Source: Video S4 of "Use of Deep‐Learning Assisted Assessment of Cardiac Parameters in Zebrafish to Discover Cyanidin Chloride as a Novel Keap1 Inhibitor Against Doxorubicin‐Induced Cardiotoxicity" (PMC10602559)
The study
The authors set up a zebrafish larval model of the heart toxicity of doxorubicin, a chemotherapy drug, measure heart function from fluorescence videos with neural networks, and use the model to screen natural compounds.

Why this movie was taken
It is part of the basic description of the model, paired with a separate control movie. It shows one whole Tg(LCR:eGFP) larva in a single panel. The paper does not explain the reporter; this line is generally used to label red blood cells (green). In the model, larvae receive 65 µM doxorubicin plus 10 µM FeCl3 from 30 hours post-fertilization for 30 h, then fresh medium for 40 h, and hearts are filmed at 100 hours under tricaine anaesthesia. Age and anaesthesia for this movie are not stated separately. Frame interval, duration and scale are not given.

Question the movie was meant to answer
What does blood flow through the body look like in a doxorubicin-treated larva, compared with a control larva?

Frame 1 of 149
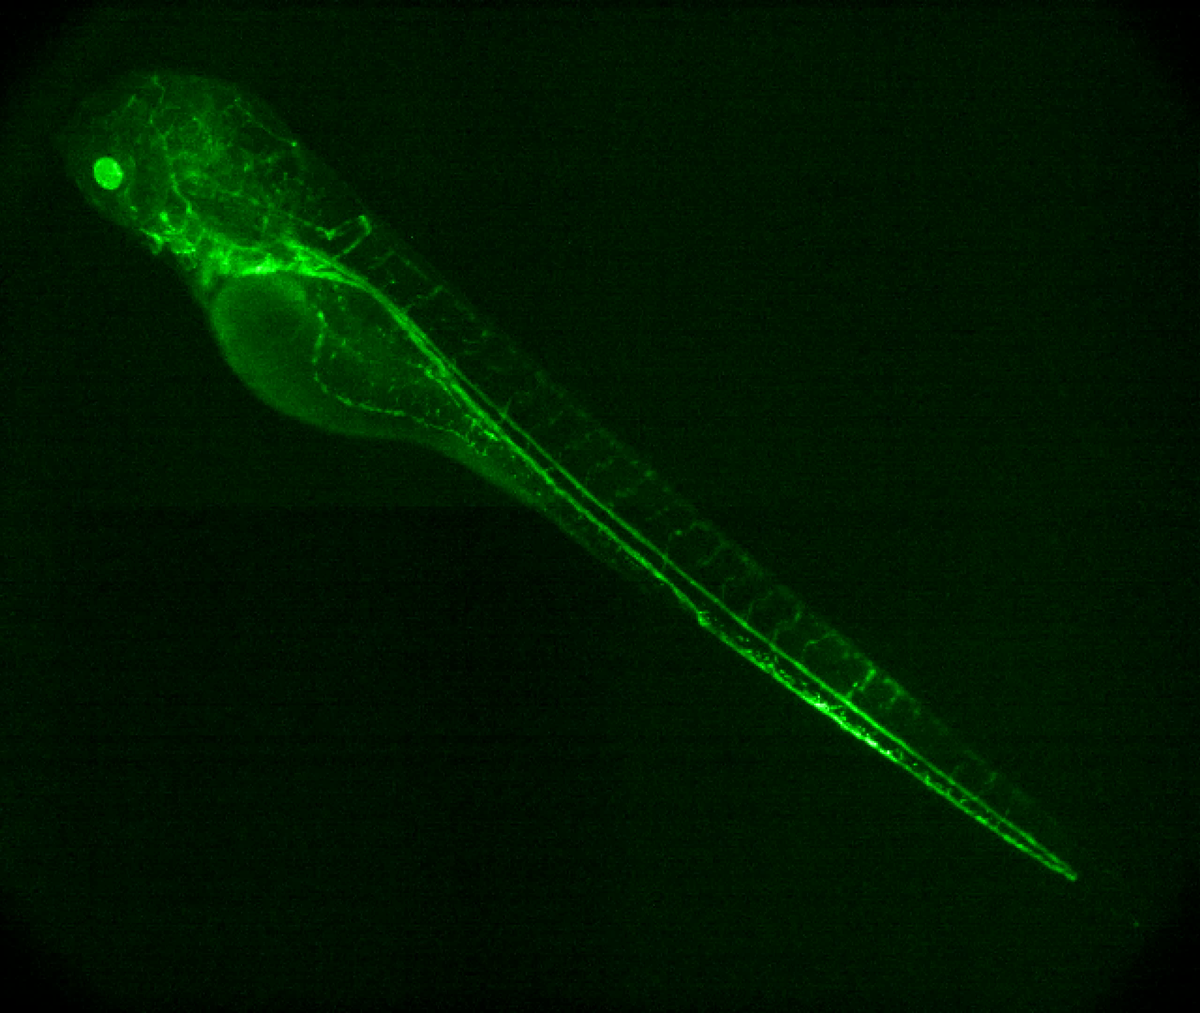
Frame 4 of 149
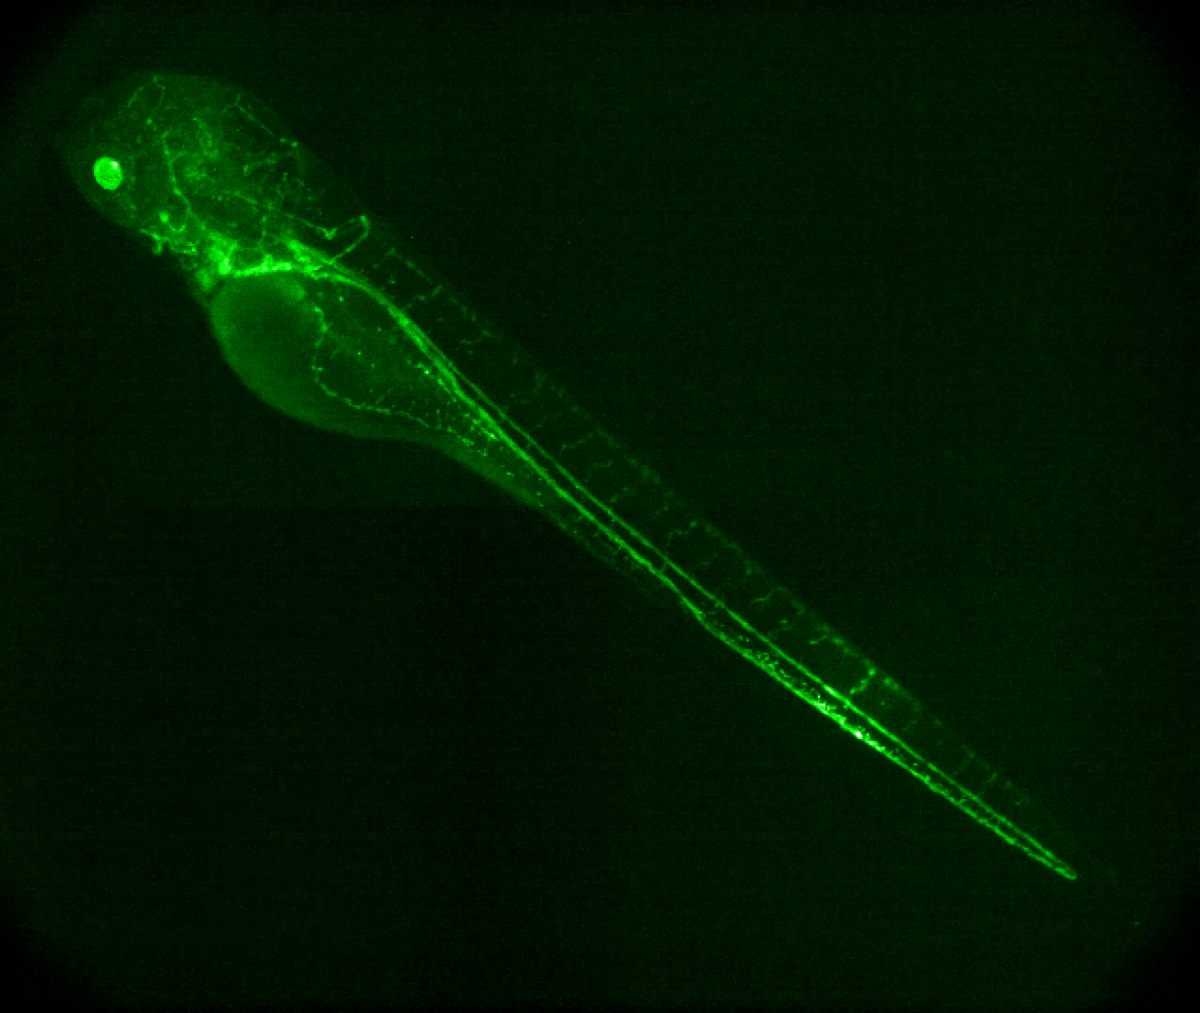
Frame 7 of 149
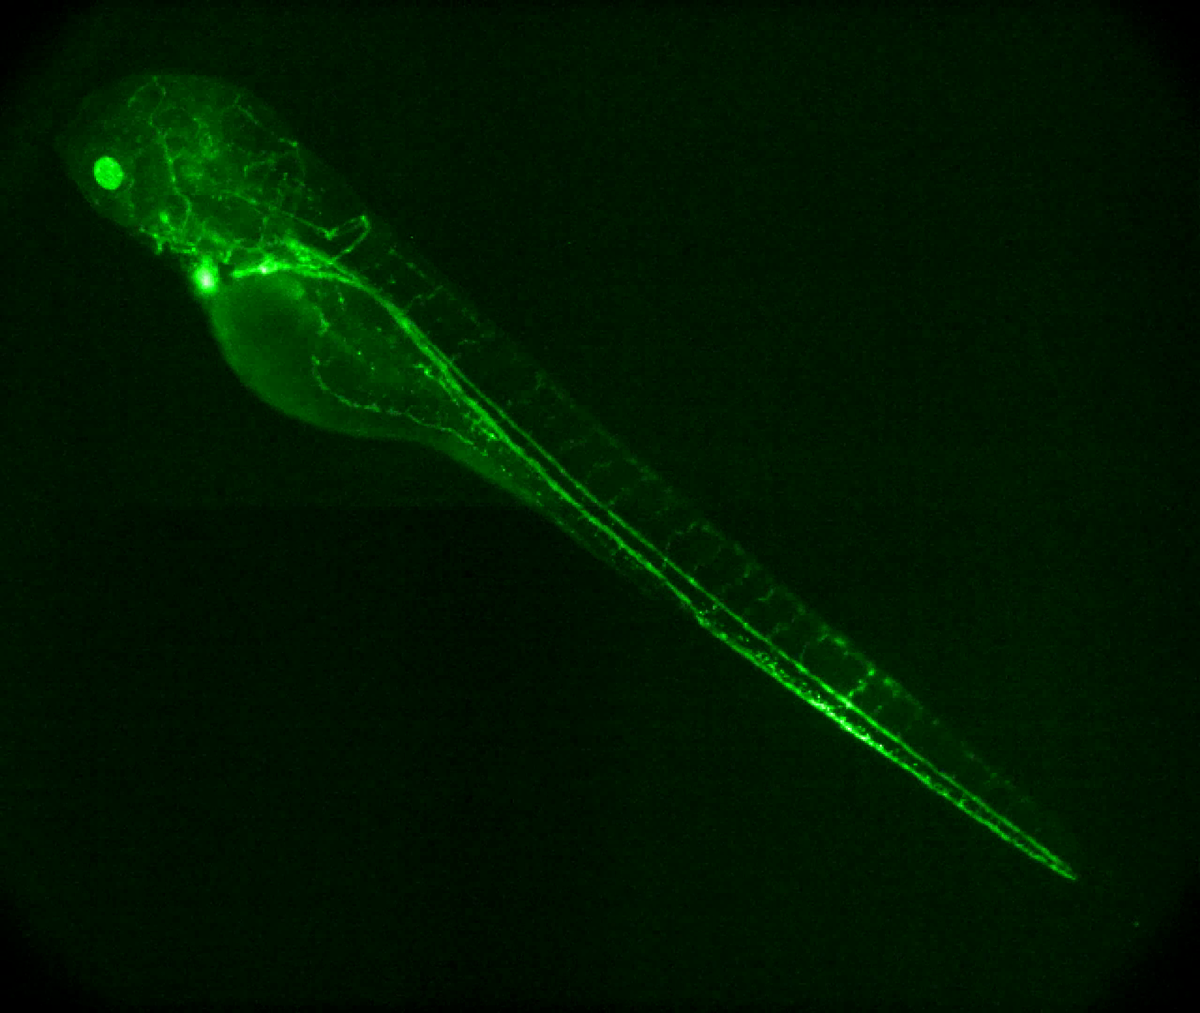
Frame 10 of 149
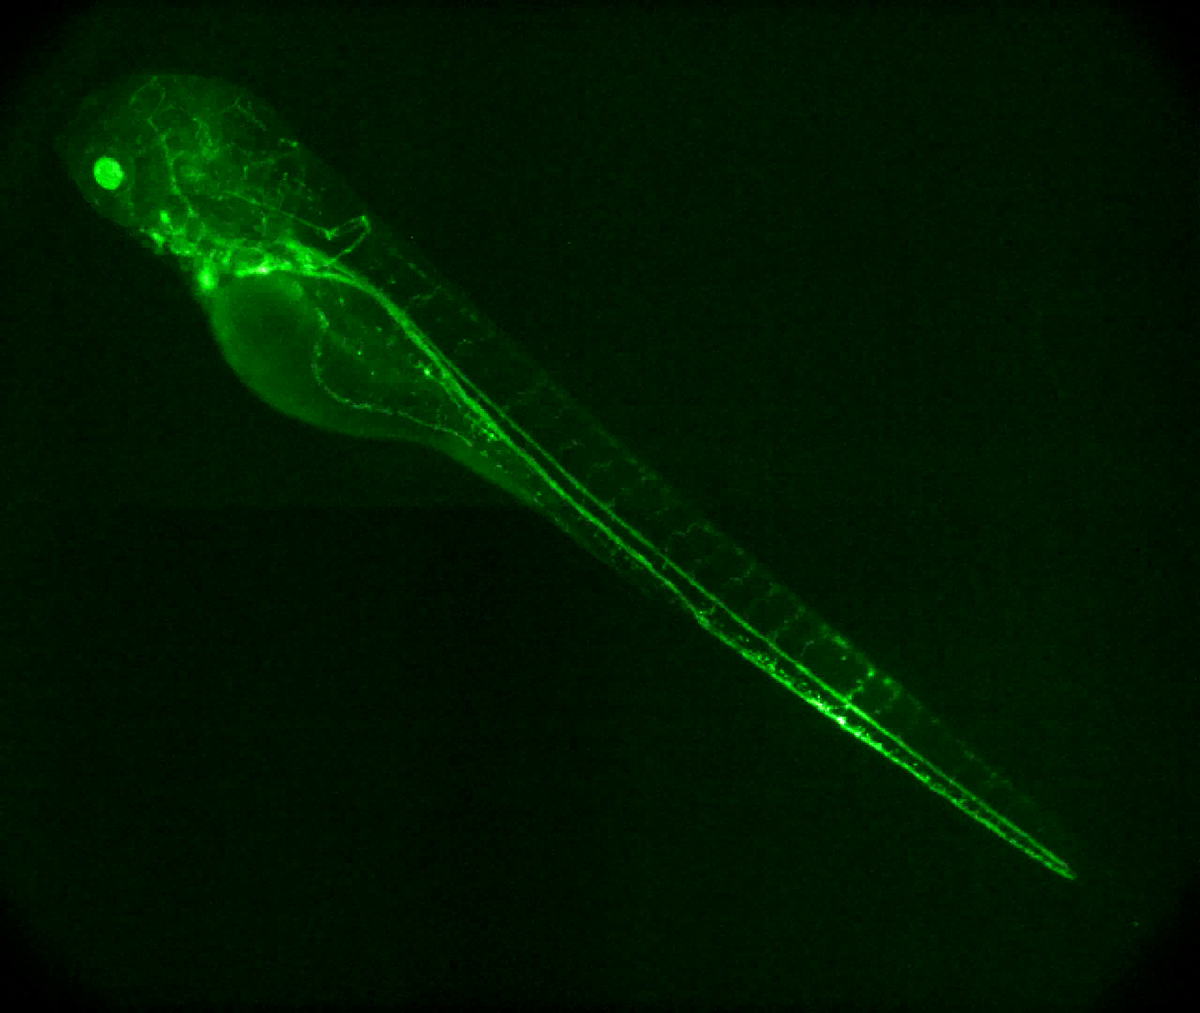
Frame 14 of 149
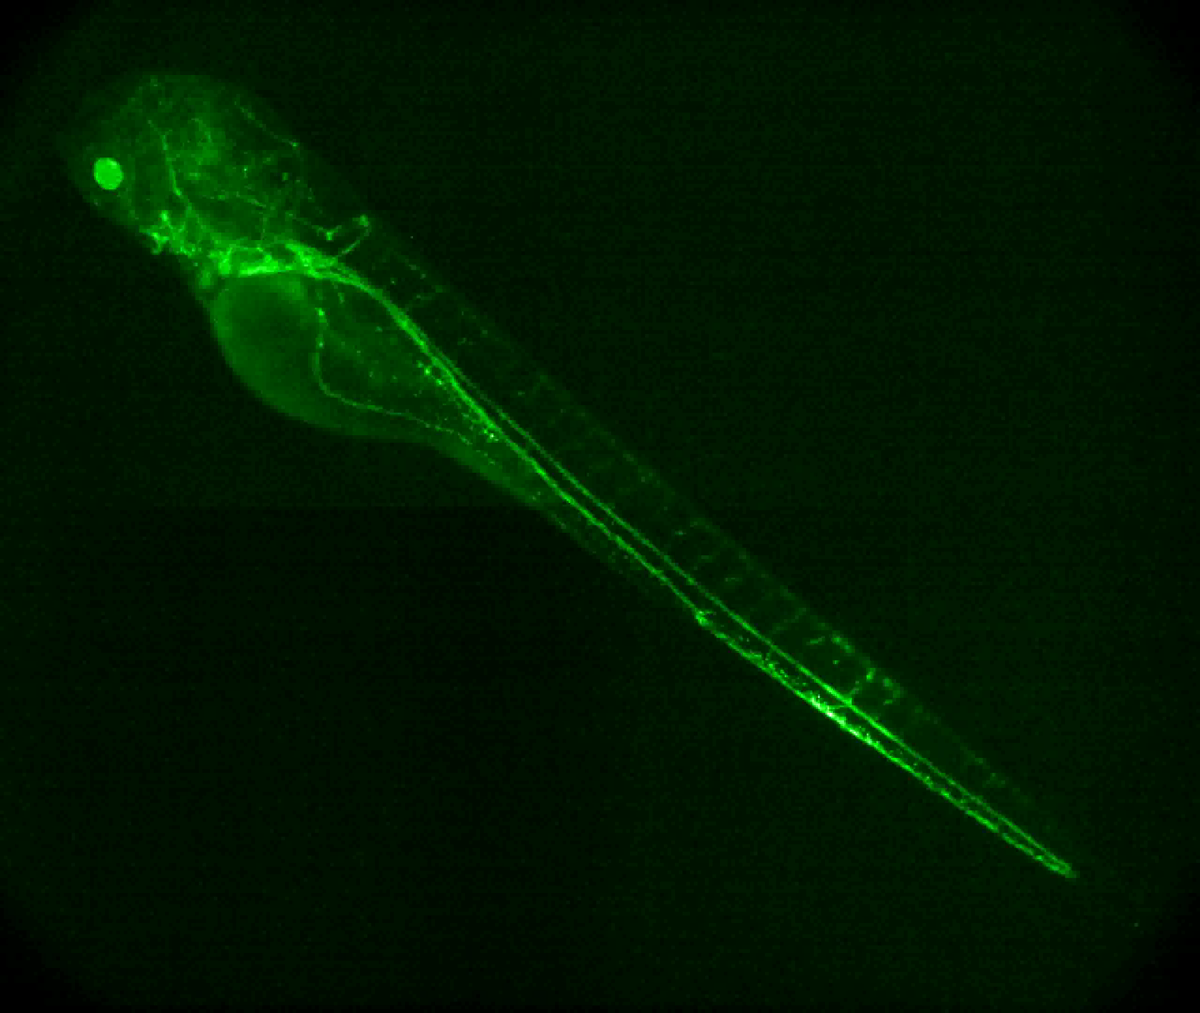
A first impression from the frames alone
The whole lens switches between a uniformly lit disc and near darkness across several heartbeats. Seen: the disc is bright at the start, fades by about frame 25, is near dark until about 67, bright again with a dip near 93, faint by about 116, and partly back at the end. Each bright or dark state outlasts several beats, so the beat does not drive it directly. The disc fills evenly instead of showing a spot. Established: a fish lens is nearly spherical and gathers light strongly, so a small emitter near its focal distance behind it can fill the whole aperture. Guess: one or a few red cells lingering deep behind the lens, for example where the hyaloid artery enters near the optic disc, light the whole lens. If so, the lens would act as an optical amplifier of single-cell stalls in a deep vessel that cannot otherwise be resolved here. Lens-expressed GFP would not be expected to vanish and return this fast.

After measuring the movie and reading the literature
A fish's lens lights up and goes dark
In one zebrafish larva with glowing red blood cells, the whole eye lens lit up evenly and went dark again over a few heartbeats, probably because the lens gathered light from blood cells passing near its focus deep in the eye, although the cells themselves were not seen.

The test that would settle this, imaging the light source at depth, cannot be done from this movie. What can be said is about one lens in one larva.

The lens is bright for about two beats, fades in steps by frame 25, stays dim to frame 66, brightens within seven frames, dips at 94, recovers and fades by 116. Its swing of 176 counts compares with at most 47 in 252 equal discs elsewhere in the head. Background, yolk and head do not follow it and the head does not drift. The observation is real, though bright phases are partly clipped and compression sharpens some steps.

At middling brightness the disc is even to its rim, although it is lopsided during the rise. It is unrelated to the heartbeat overall (r=0.06), with only a weak nominal bias in the falls. Lens GFP cannot come and go like this. Red cells crossing an arc over the lens stay sharp, and in 8 of 11 passes the lens core does not change. In three it does, and another pass comes just before the main brightening. Arc cells are thus not enough to light the lens, but they may feed the vessel that does.

Optics suggests a source near the focus. Zebrafish focal length is about 2.3 lens radii, reaching the pigment epithelium (PMC4205002). With assumed body length and objective aperture, only a patch 6-13 micrometres in radius would fill the lens, with a gain of 27-93. The disc holds about 120 times the light of a typical spot, so a few cells, or one with focused excitation, would do. This favours the first reader's amplifier but puts the source deeper than vessels on the lens or inner retina. That step is inference. Stalling is untested.

The chief rival is a small eye turn. The arc path moves by only about half a pixel between dim and moderately bright phases, and surrounding texture by half a pixel or less. A turn of a degree or two remains possible. Pooled cells behind the lens also remain possible, and slow spots at its lower-left margin are unexplained.

The other red-cell movie, a larva with weak flow, shows only a faint glow: 0 of 1 repeats. The paper's text, Figures 1 and 2 and supplement do not mention the eye. By content this larva looks like the control, so doxorubicin should not be invoked.

Eyeshine is the nearest known effect (PMC5943592); the fluorescent, switching version was not found in ten searches. Its firmest use is a warning: a glowing lens in a blood-reporter fish need not mean lens expression.

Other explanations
(a) Small eye rotation moving a fixed fluorescent patch into the accepted spot (about 15%). Tested: the arc path at frames 92-105 differs from its dark-phase path by -0.47 px on average (sd 0.95, max 1.96, n=10 spots) and late frames by -0.19 px (n=21); surrounding eye texture best fits at shifts of 0.5 px or less in each axis between bright and dark (a known 2 px/1 px test shift was followed). This disfavours but does not exclude a turn of a degree or two. In the brightest phases the arc could not be tracked because of clipping. (b) Many red cells pooled in the hyaloid net just behind the lens (about 10%): should be patchy; 8 of 11 arc passes leave the core unchanged, but other branches are unseen, and slow spots at the lower-left lens margin (frames 91-105) are unexplained. (c) Vessels behind an unpigmented eye lighting the lens (about 5%; pigment state is not stated). (d) Lens GFP or autofluorescence (<2%): cannot vanish and return this quickly. (e) Lamp, gain, bleaching or compression (<3%): controls steady; key-frame steps sharpen some edges. (f) Heartbeat as direct driver: not supported.

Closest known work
Nearest in kind: PMC5943592 (opened), eyeshine in a scorpionfish: light returned through lens and pupil from behind, including coaxial retroreflection 12 times a white standard. Same: the lens turns deep light into a bright pupil. Different: reflected or transmitted ambient light in adults, not fluorescence, not blood cells, no switching over heartbeats. PMC4205002 (opened): zebrafish lens focal length and its match to retinal radius; optics only. PMC2169232 (opened): larval hyaloid vessels attached to the lens and artery entering by the optic stalk; anatomy only. PMC4406013 (opened): hyaloid and choroidal systems in larvae. PMC3795766 (opened): labelled red cells in larval eye vessels; no lens filling in passages read. PMC5659228 (opened): through-lens imaging of adult retina. What is left as new: a fluorescent whole-lens disc coming and going in a red-cell reporter larva. Ten searches of titles and abstracts found none; that is a limited search.

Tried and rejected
Phase-lock to the heart: nothing reliable. Arc cells as sole cause: 8 of 11 passes leave the core unchanged, 3 do not, and one precedes the main rise. Cell-by-cell brightness steps and direction of filling: not readable through clipping and block compression. Eye rotation: disfavoured at about 1 px, not excluded. Lens centroid while well lit ranges 2.2 px in x and 4.9 px in y (sd 0.47 and 0.92, 62 frames); it does not follow brightness (r 0.14 and -0.22), but the spread limits the rotation test. One script failed for memory and one stopped on a code error after printing the values used.

